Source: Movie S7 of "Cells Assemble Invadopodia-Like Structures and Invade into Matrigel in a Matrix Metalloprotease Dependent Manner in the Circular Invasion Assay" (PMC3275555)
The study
The authors adapt and characterise an assay for filming cancer cells beside and under a gel. Cells are seeded in a glass-bottom dish around a silicone stopper, the stopper is removed to leave a clean cell-free space, and Matrigel (a basement membrane matrix) is laid over the cells and left to set.

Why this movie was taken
It tests the role of matrix metalloproteases, enzymes that cut extracellular matrix, using the broad-spectrum inhibitor GM6001. All cells are MDA-MB-231 human breast adenocarcinoma cells. Left panel: control. Right panel: 25 µM GM6001 in the medium. The images are greyscale transmitted light with no fluorescent marker. In each panel the cells start on the left and the cell-free space is on the right. The caption gives one image every 3 min; the printed clock runs to about 37 h over 151 frames, so frames in this file are about 15 min apart. No scale bar is shown.

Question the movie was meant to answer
Does the inhibitor change how the cells move into the cell-free space under Matrigel, and if so, how?

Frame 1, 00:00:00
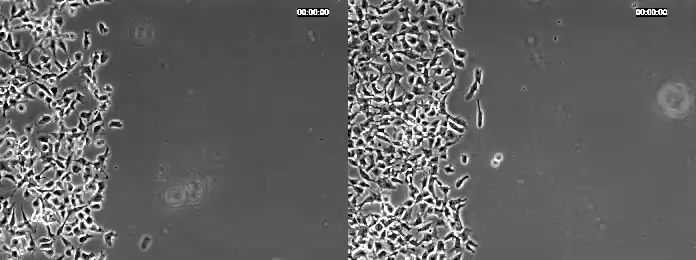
MDA-MB-231 cells are mesenchymal-like breast cancer cells that, from other work, have little E-cadherin, so they tend to migrate as loosely connected individuals rather than as a sealed sheet. Actin polymerisation pushes out the front, adhesions grip glass or matrix, and myosin contraction brings up the rear. Here the Matrigel lid, rich in laminin and collagen IV, resists the advancing cell. A cell can cut the matrix with metalloproteases such as MT1-MMP, or deform it and squeeze along the glass–gel interface. GM6001 blocks the first route by binding the catalytic zinc of these enzymes, so the comparison asks how far invasion depends on cutting.

Both populations are still at the starting line. Spindle-shaped and polygonal cells, spread and evidently attached, end at a ragged margin, and the space beyond is almost empty. A few lie just ahead, either left behind by the stopper or early leavers; a bright, rounded pair on the inhibitor side may be dividing or weakly attached. The faint ringed objects are out of focus, so they are not invaders in the cell plane.

The control cells are more sparsely packed, with gaps between them, whereas the treated cells are denser. Crowding can itself influence migration, so this difference must be kept in mind.

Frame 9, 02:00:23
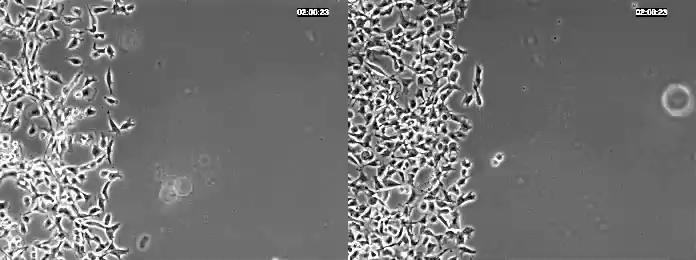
Control cells are loosening their edge and sending individuals into the space, while the inhibitor-treated front has advanced only slightly. In the control, cells at the margin separate, stretch into spindles and move a short way ahead. The lone leader lengthens and edges forward, and a follower reaches it and stays in contact. This fits mesenchymal crawling, with a protrusion gripping ahead of a slower, contracting rear.

Behind them, control cells gather into bright, crowded strands and the gaps between strands widen. They are probably pulling on one another and on the matrix, as contractile cells often do with Matrigel.

Treated cells still change shape, and the edge has caught up with a couple of cells just ahead, so GM6001 has not paralysed them. They stay packed, without comparable strands. Two hours is too early to separate lost proteolysis from the density difference.

The rounded treated pair has neither spread nor moved, making weak attachment or poor health likelier than division.

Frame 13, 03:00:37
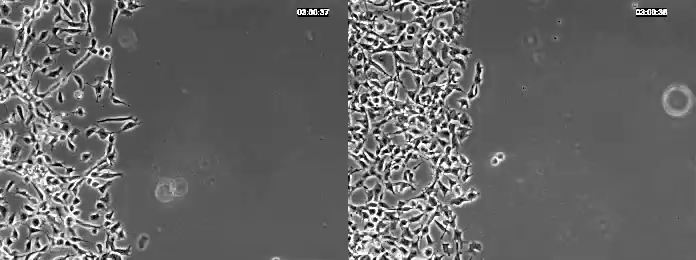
Control cells are still exchanging neighbours and sending spindles forward, but the front gains less than a cell length in this hour. The follower touching the leader swings round, elongates and ends up lying beside it, both pointing into the space. The follower could be using the leader as a guide, or using matrix the leader has already loosened; transmitted light cannot separate these. Lower down, another edge cell stretches outward while staying joined to the cells behind.

The crowded strands noted earlier now look transient: some disperse while other cells line up into a chain curving around a gap. This suggests that contacts are made and released as cells pull, rather than one steady collapse.

GM6001-treated cells also shuffle and open rounded gaps within the sheet, so motility and probably contractility persist. Their margin barely advances, though one short group near the lower edge reaches out. With the control also slow, a protease effect remains unproven. The isolated rounded pair is still in place.

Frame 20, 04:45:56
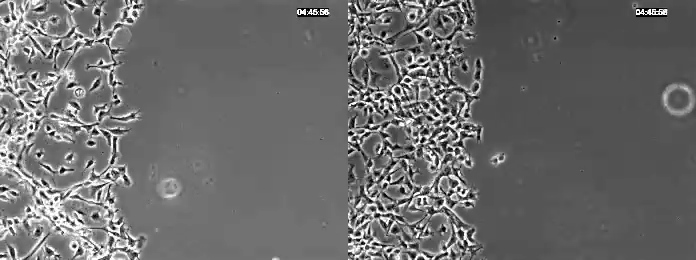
Control cells are wiring themselves into cords rather than advancing. Spindles join end to end, so the chain around the lower gap has persisted and a second set of cords now encloses a gap above it, with scattered single cells left inside each. This corrects my earlier emphasis on transience: individual contacts turn over, but the network is consolidating. MDA-MB-231 and other contractile cells are known to form such networks with Matrigel, so cells here are probably pulling on the gel and aligning along the tension, though the matrix itself is invisible.

The leader shows how little this effort yields at the front. Its follower pulls back to the cells behind, the leader contracts into a compact, spiky shape, then stretches out again with a branching tip, for almost no net gain.

GM6001-treated cells also open more rounded gaps bordered by elongated cells, so this rearrangement evidently does not require full metalloprotease activity. Their edge creeps forward slightly. Neither front has yet broken away, so the inhibitor's effect on invasion remains unresolved.

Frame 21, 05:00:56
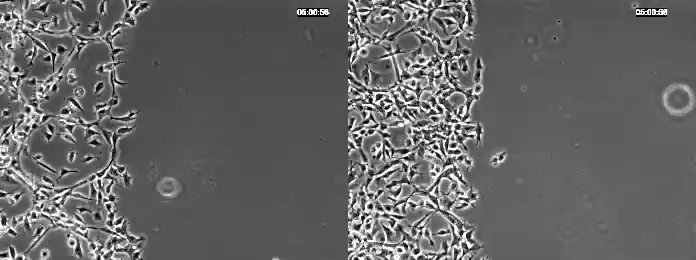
Control cells are tightening the lower ring into a continuous cord. Along its outer and lower sides, cells that sat at odd angles now lie end to end in a smooth, thin arc. That shape suggests a line under tension, with each cell probably pulling on its neighbours and the gel while aligning along the force. Single cells inside the gap keep stretching and turning without joining the cord, so they remain motile.

At the front, one control spindle completes a small crawling step: its tip gains a little ground while its tail shortens much more, drawing the body forward. The spindles just above it stay extended without gaining ground, so protrusion alone does not guarantee advance.

GM6001-treated cells also align into straighter strands, converging at a junction near the lower edge, which strengthens the view that cord formation tolerates the inhibitor. Neither margin advances appreciably in these 15 minutes, so the interval cannot reveal an invasion difference.

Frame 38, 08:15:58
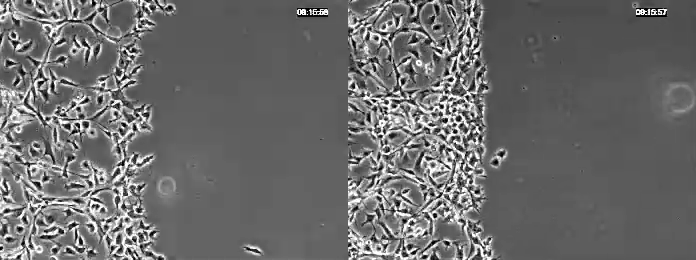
The two fronts diverge over these four hours. Control cells gain roughly a cell length along a ragged edge of outward-pointing spindles. GM6001-treated cells gain less than half as much. They mostly fill the recesses between their foremost cells, which have hardly moved since the start, so a dense band of compact cells now lies behind a strikingly straight margin, with gaps and curved strands persisting further back. They evidently still move, so they are probably piling up against gel they cannot readily open. Their higher density might be expected to push the edge outward, which makes a protease effect more plausible but does not prove it.

My view that the control network was consolidating needs correcting. The taut lower arc breaks into individual cells within about an hour and a half; cells spread through the gap, and new bundles form below, so tension lines are rebuilt as cells exchange partners.

The isolated control spindle entered from below and crawls toward the population, so it is not a front escapee. The treated pair stays put but loses its round, bright outline within the first hour, so it has probably begun to flatten and attach, which argues against my suspicion of poor health.

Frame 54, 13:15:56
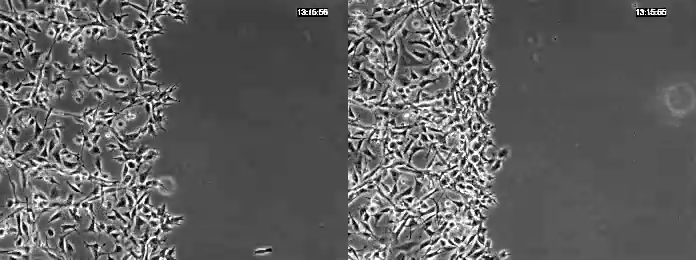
Control cells are now invading as small groups. Several clusters of spindles with spiky, outward-pointing tips advance roughly a cell length in four hours, while the stretches between them lag. Leaders have probably opened or loosened the gel for cells behind them, by cutting, pulling or both.

GM6001-treated cells gain only about a third as much. Their straight margin becomes gently scalloped with short points and reaches the isolated pair, so the inhibitor slows advance without abolishing it. The pair itself has stretched into two short spindles during the last two hours, before the front arrives. Those cells were therefore slow to spread rather than dying, although they still hardly move. Behind the edge, several open gaps narrow or fill as spindles move in, so the treated cells remain motile but crowded. The density difference still confounds the comparison.

Control cords keep breaking and re-forming around shifting gaps. Rounded, bright cells, some paired, may be dividing.

The isolated control spindle needs a correction: it crawled toward the population, shortened, then elongated and turned back, so its heading was not lasting attraction.

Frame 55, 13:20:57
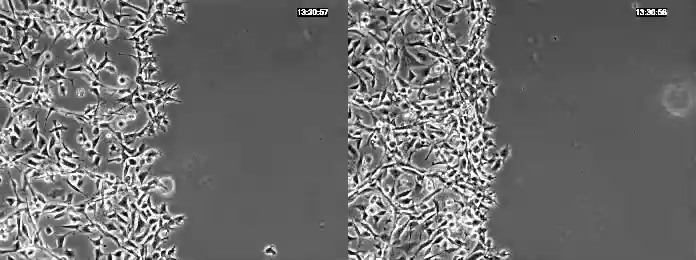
Control cells spend this interval changing shape and partners behind the front, not invading; neither margin gains measurable ground, so it adds nothing to the inhibitor comparison. One spindle in the lower gap stretches to roughly one and a half times its length while its middle stays almost still, showing protrusion without the rear release needed for a crawling step. Below it, cells bordering the gap swing into parallel alignment, while the cord above survives as neighbours shift beneath it. A single cord can therefore outlast many contacts, probably because tension is shared among several cells and the gel.

The isolated control cell shortens from a thin spindle into a bright, compact, spiky body, shifting slightly away from the population. This probably reflects contraction between crawling steps, although early mitotic rounding is possible. GM6001-treated cells still shuffle within their crowded band, so they retain motility without breaking through.

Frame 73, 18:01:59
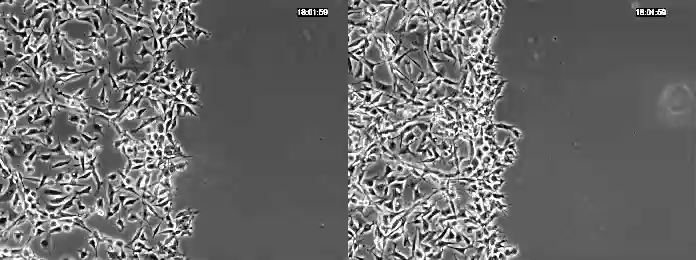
Control cells keep advancing in groups, by about a cell length over this stretch, and followers now pack in behind them. Spiky leaders still head the clusters, while the recess between the upper two partly fills. Compact cells accumulate behind the leading spindles as a new gap opens further back, so forward movement is probably drawing cells out of the loose network.

That crowded band weakens my earlier reading: compaction behind the edge is not peculiar to GM6001 and may reflect gel resistance in both conditions. What still differs is progress, since the treated margin gains only about half as much. Treated cells gather around the formerly isolated pair, turning it into the most advanced part of their front, so this lead comes partly from cells that already sat in the gel. Just above, one treated spindle reaches outward and curves toward that group, enclosing a small gap, so inhibited cells can still make local sorties, probably by pulling or squeezing.

The central control cord bends and changes members but persists, as crawling spindles populate the gap above it. The isolated control cell elongates and leaves the way it entered, so its compact shape was not lasting mitotic rounding.

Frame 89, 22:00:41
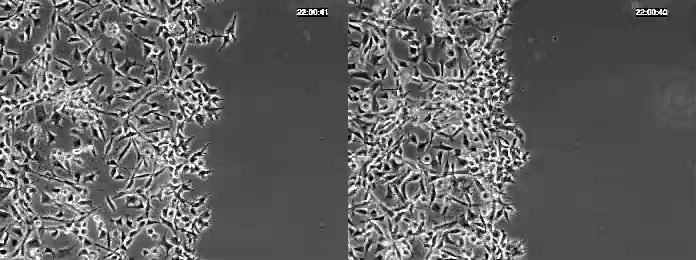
Control cells now break out in single file as well as in clusters. From the uppermost group a narrow chain grows into the gel, its tip gaining about one and a half cell lengths, fastest in the first two hours. The leader then turns and stretches sideways along the front, and a follower's body moves up into the corner behind it, probably using a path the leader opened or loosened. Within the file, another follower rounds up for about 45 minutes and is then replaced by two small adjacent bodies, probably a division, so invading cells may still be cycling. The broader clusters gain about a cell length.

GM6001-treated cells gain roughly half as much or less. Their curved sortie launches no chain: neighbours fill the enclosed gap within about three hours, leaving a blunt bulge of compact cells around the former isolated pair. Inhibited cells can start an outgrowth but extend it poorly, as expected if matrix cutting helps clear a track, although density remains a confounder.

Spindles refill the gap behind the control front, so my suggestion that advance was draining the network does not hold here.

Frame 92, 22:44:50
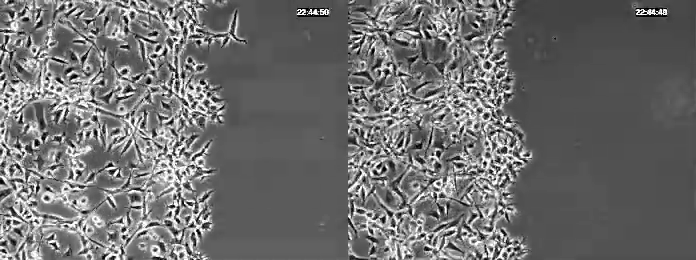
The front of the control file is probing the gel ahead while its cell bodies stay almost still. A new slender branch extends into the space over about 45 minutes, gaining roughly half a cell length. The sideways arm lengthens too and now holds a thick, dark body of its own, so at least two cells probably share the front, pulling in different directions; which of them owns the forward branch is unclear. The follower chain stays attached behind. The broader control clusters and the GM6001-treated edge barely advance, so this interval adds nothing about invasion rate.

Behind the control front, the network is extending as well as turning over. A cord that ended at a gap sends a thin process across and joins cells on the far side within about half an hour. Nearby, a smooth arc forms over a widening gap, as expected of cells under shared tension.

In the lower gap, a control cell rounds up within 15 minutes and stays round, with a second appearing later. Mitotic entry is plausible, but no daughters are visible yet, so detachment remains possible.

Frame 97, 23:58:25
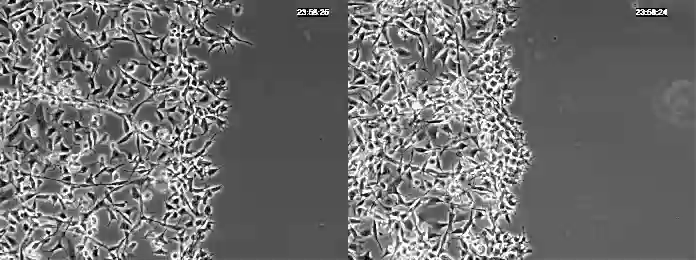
The control file loses its sideways cell and commits to the forward tip. The sideways cell thickens, separates from the junction and rounds into a compact body within about 45 minutes. It is probably the original leader, which had turned along the front, so the file carries on after a change at its head. The forward tip first pulls back slightly, then lengthens over the last half hour to just beyond its earlier reach, with followers still behind it. Other control spindles advance by a fraction of a cell length, while the GM6001-treated bulge stays blunt, packed and almost stationary.

Behind the control front, spindles hanging beneath the central cord loosen and shift into the gap below, leaving clear space under a smoother arc. The cord again outlasts its side contacts, as expected if tension runs along it.

In the lower gap, one rounded control cell widens into a possible doublet, then spread cells occupy that place. Division now looks likelier than detachment, although daughters cannot be traced with certainty.

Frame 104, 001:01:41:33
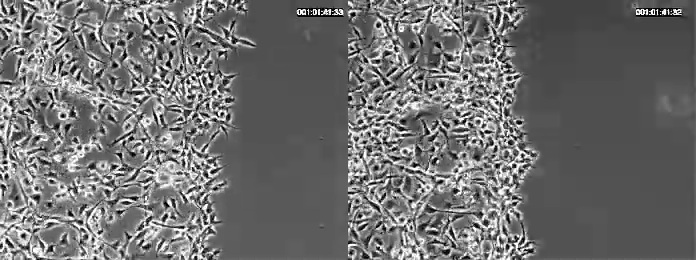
Control cells are rebuilding the network beneath the central cord faster than they are advancing. Cells crossing the lower gap thin out, leaving a clearer space under the cord by the end, while a row of compact, bright cells gathers along its lower side. So many neighbours becoming compact in one line suggests local contraction or loosened grip rather than simultaneous mitoses. The cord still spans the field, but its smooth arc toward the front loses its earlier junction, so shared tension does not fix its attachments.

The control leader's forward tip gains only slightly, and its crossed, spindly neighbours remain close behind, so the commitment I inferred has not yet become a body-length step. Spindles lower along the front gain a fraction of a cell length.

GM6001-treated cells also advance: their blunt bulge tapers to a short point, gaining perhaps a third of a cell length. They can evidently push or squeeze forward, but still launch no chain.

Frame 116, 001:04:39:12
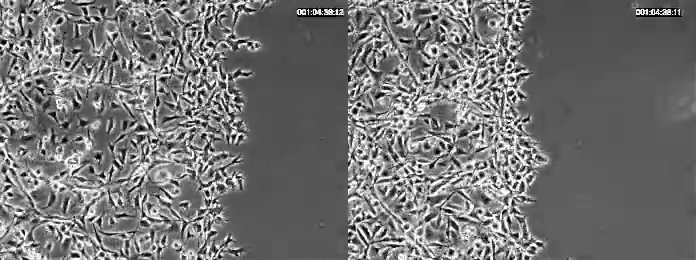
The control front is now advancing at several points, gaining roughly half to one cell length in three hours. The leader finally completes the step I had doubted: its tip extends for about two hours, then draws back slightly as the cell mass thickens and shortens close behind it, as expected when contraction brings up the rear. Just below, a second narrow file pushes out, and broader clusters also advance, so single-file invasion no longer depends on one exceptional leader.

The GM6001-treated bulge and neighbouring points gain about half a cell length or less, remaining broad-based and packed. This supports slowed, poorly extended outgrowth rather than arrest, with density still unresolved.

The central control cord outlasts much of this turnover but frays in the last half hour, as spindles align across it and a steeper strand forms toward the front. Tension is probably being redirected. Below, the compact row loosens and spread cells repopulate the gap, favouring temporary contraction over synchronous mitosis.

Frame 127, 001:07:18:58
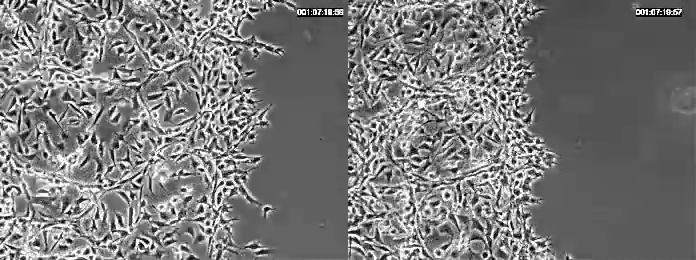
Control cells are invading faster, now through several files at once. The upper leader keeps its followers and gains rather more than a cell length in under three hours, while a file enters at the top of the field and a broad central cluster advances about as far. A new file leaves the lower front: its leader stretches out over about an hour, slows, then becomes compact and many-tipped, tethered by a thin strand. The second file I noted earlier stalls, so forming a tip does not ensure advance.

The GM6001-treated bulge gains about half a cell length and stays broad. Another treated outgrowth reaches out at the lower border, where its base is cut off, so the inhibitor slows extension without abolishing it.

The fraying control cord re-forms along the steeper line toward the front, supporting redirected tension, and a lower cord tightens beneath it. Treated cells align into a long cord leading toward the bulge, so contractile alignment probably persists where invasion is impaired.

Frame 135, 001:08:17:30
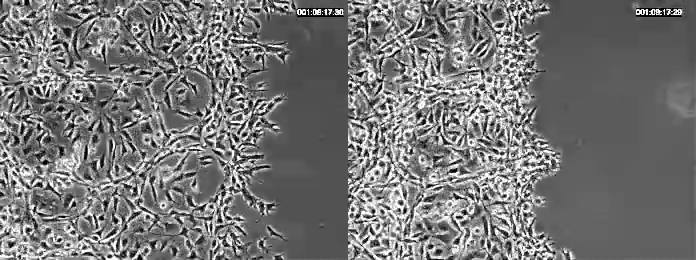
Control cells are consolidating the files they opened, with followers moving up alongside or replacing leaders. Over about two hours by the clock, the upper leader's tip gains little while a second spindle draws level, turning its narrow file into a two-pronged one. In the lower file, the tethered leader stretches and separates within about 45 minutes, lies along the front for a short while, then turns obliquely outward and crawls on alone as followers occupy its former place. A leader can therefore leave without the file collapsing, probably because its track or the trailing cells persist. The broader clusters gain roughly half to one cell length.

GM6001-treated cells gain only a fraction of that: the bulge stays blunt and packed, though one thin spindle pokes out above it.

Behind the control front, the steeper cord bends over the lower gap into a smooth arc, mostly in the last hour, and the gap above it becomes rounder. Cells inside remain separate and motile, so tension is probably carried by the encircling cells. Treated cords also persist, again suggesting that the inhibitor spares contractile alignment more than advance.

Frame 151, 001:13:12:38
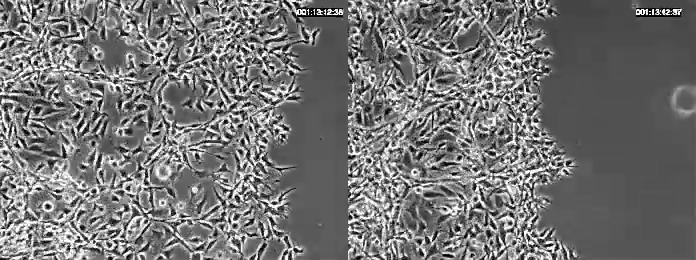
Over these last four hours, control cells turn separate invasive files into a broader advance. Followers fill much of the recesses between clusters, and the front gains roughly one cell length. The cell that had left the lower file no longer stands apart: cells from its old file and others from the group at the lower border link up with it into a chain. The uppermost leader stretches into a thin spindle, then branches at its tip and reaches furthest.

GM6001-treated cells advance too, mostly by about half a cell length. Their bulge sharpens into a wedge tipped with spindles, so bluntness is not fixed, but its base stays broad and packed and no single file leaves. The cord behind it straightens, then becomes less distinct, while cells beside it align toward the front.

The control arc over the lower gap breaks up after two to three hours, whereas another strand now runs to the front. Contractile remodelling thus persists in both populations. Metalloprotease activity probably speeds and extends gel invasion without being strictly required, although density remains a confounder.

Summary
MDA-MB-231 cells crawl by extending a tip, gripping, and contracting the rear. Under Matrigel they must also cut, deform or squeeze past matrix. During the first five hours, control cells mainly exchanged neighbours and built cords around gaps, while both fronts crept forward. By 09:15 the fronts had diverged: control spindles pointed outward, whereas GM6001-treated cells had filled the recesses behind a straight margin whose foremost cells had hardly moved. Control cells advanced as spiky clusters by 13:15. From about 18 h a file of cells grew out, and by about 31 h several files were advancing. Followers then filled the recesses between them, producing a broad, ragged front by 37 h. The treated front also kept moving, as a packed margin with a blunt bulge, built around a pair of cells already sitting ahead, that sharpened into a broad-based wedge. Behind both fronts, cells kept forming and dissolving cords, probably by pulling on one another and the gel, so the inhibitor spared motility and rearrangement more than outward progress.

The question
Partly answered. GM6001 slows invasion without stopping it: by 37 h the treated front had gained about 44% of the control distance, roughly four cell lengths against nine. The difference is ambiguous for about five hours, visible by 09:15 and largest in absolute distance at the end. Both fronts speed up by about a third, so the speed ratio stays near 0.4 to 0.5 throughout. The manner also differs. Control cells extend spindle-led files from about 18 to 20 h, as untreated cells do in another movie of this assay, whereas treated cells advance mostly as a packed front with short points and one wedge, though occasional spindles reach out. Metalloprotease activity therefore probably helps cells open and extend tracks but is not strictly required. Other work agrees that Matrigel is not an absolute protease barrier: GM6001 cut ovarian cancer cell penetration by about 30% in one line and not at all in another (PMC2519089), and protease inhibition did not reduce MDA-MB-231 motility inside pure basement membrane gel (PMC6175826). The treated side was denser at the start but about equal to the control by 18 h, with no change in the speed ratio, so density alone is an unlikely cause. One field per condition, no visible matrix and no gel-free or solvent comparison still prevent a firm conclusion.

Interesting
1. Treated cells form cords and gaps from about 3 to 5 h, as control cells do. Contractile remodelling may need less proteolysis than invasion. I am fairly confident of the cords, less so of tension. Test with fluorescent matrix or beads for traction, plus laser cuts or blebbistatin, with and without GM6001.

2. Control files survive changes at their head: near 23 h the upper file sheds a cell that is probably its first leader, and around 31 to 33 h a lower leader separates and followers take its place. A lasting track could explain this, since another movie of this assay shows cells leaving visible tunnels, but cell contacts or shared guidance could too. Confidence is high in the lower case, moderate in the upper. Ablate leaders, label cells and matrix, and ask whether followers keep the path.

3. The treated wedge lies where two rounded cells sat ahead of the front from the start, flattened slowly, and were joined at about 13 h. It leads its neighbours by about the same distance from 09:15 to 33 h, and only modestly more at the end. The wedge may therefore reflect a head start or gel loosened by the pair, rather than a late switch or fading drug; the steady treated speed also argues against fading. Confidence in the position is high, in the cause low. Place single cells ahead of fronts with and without inhibitor, and measure residual matrix cleavage.

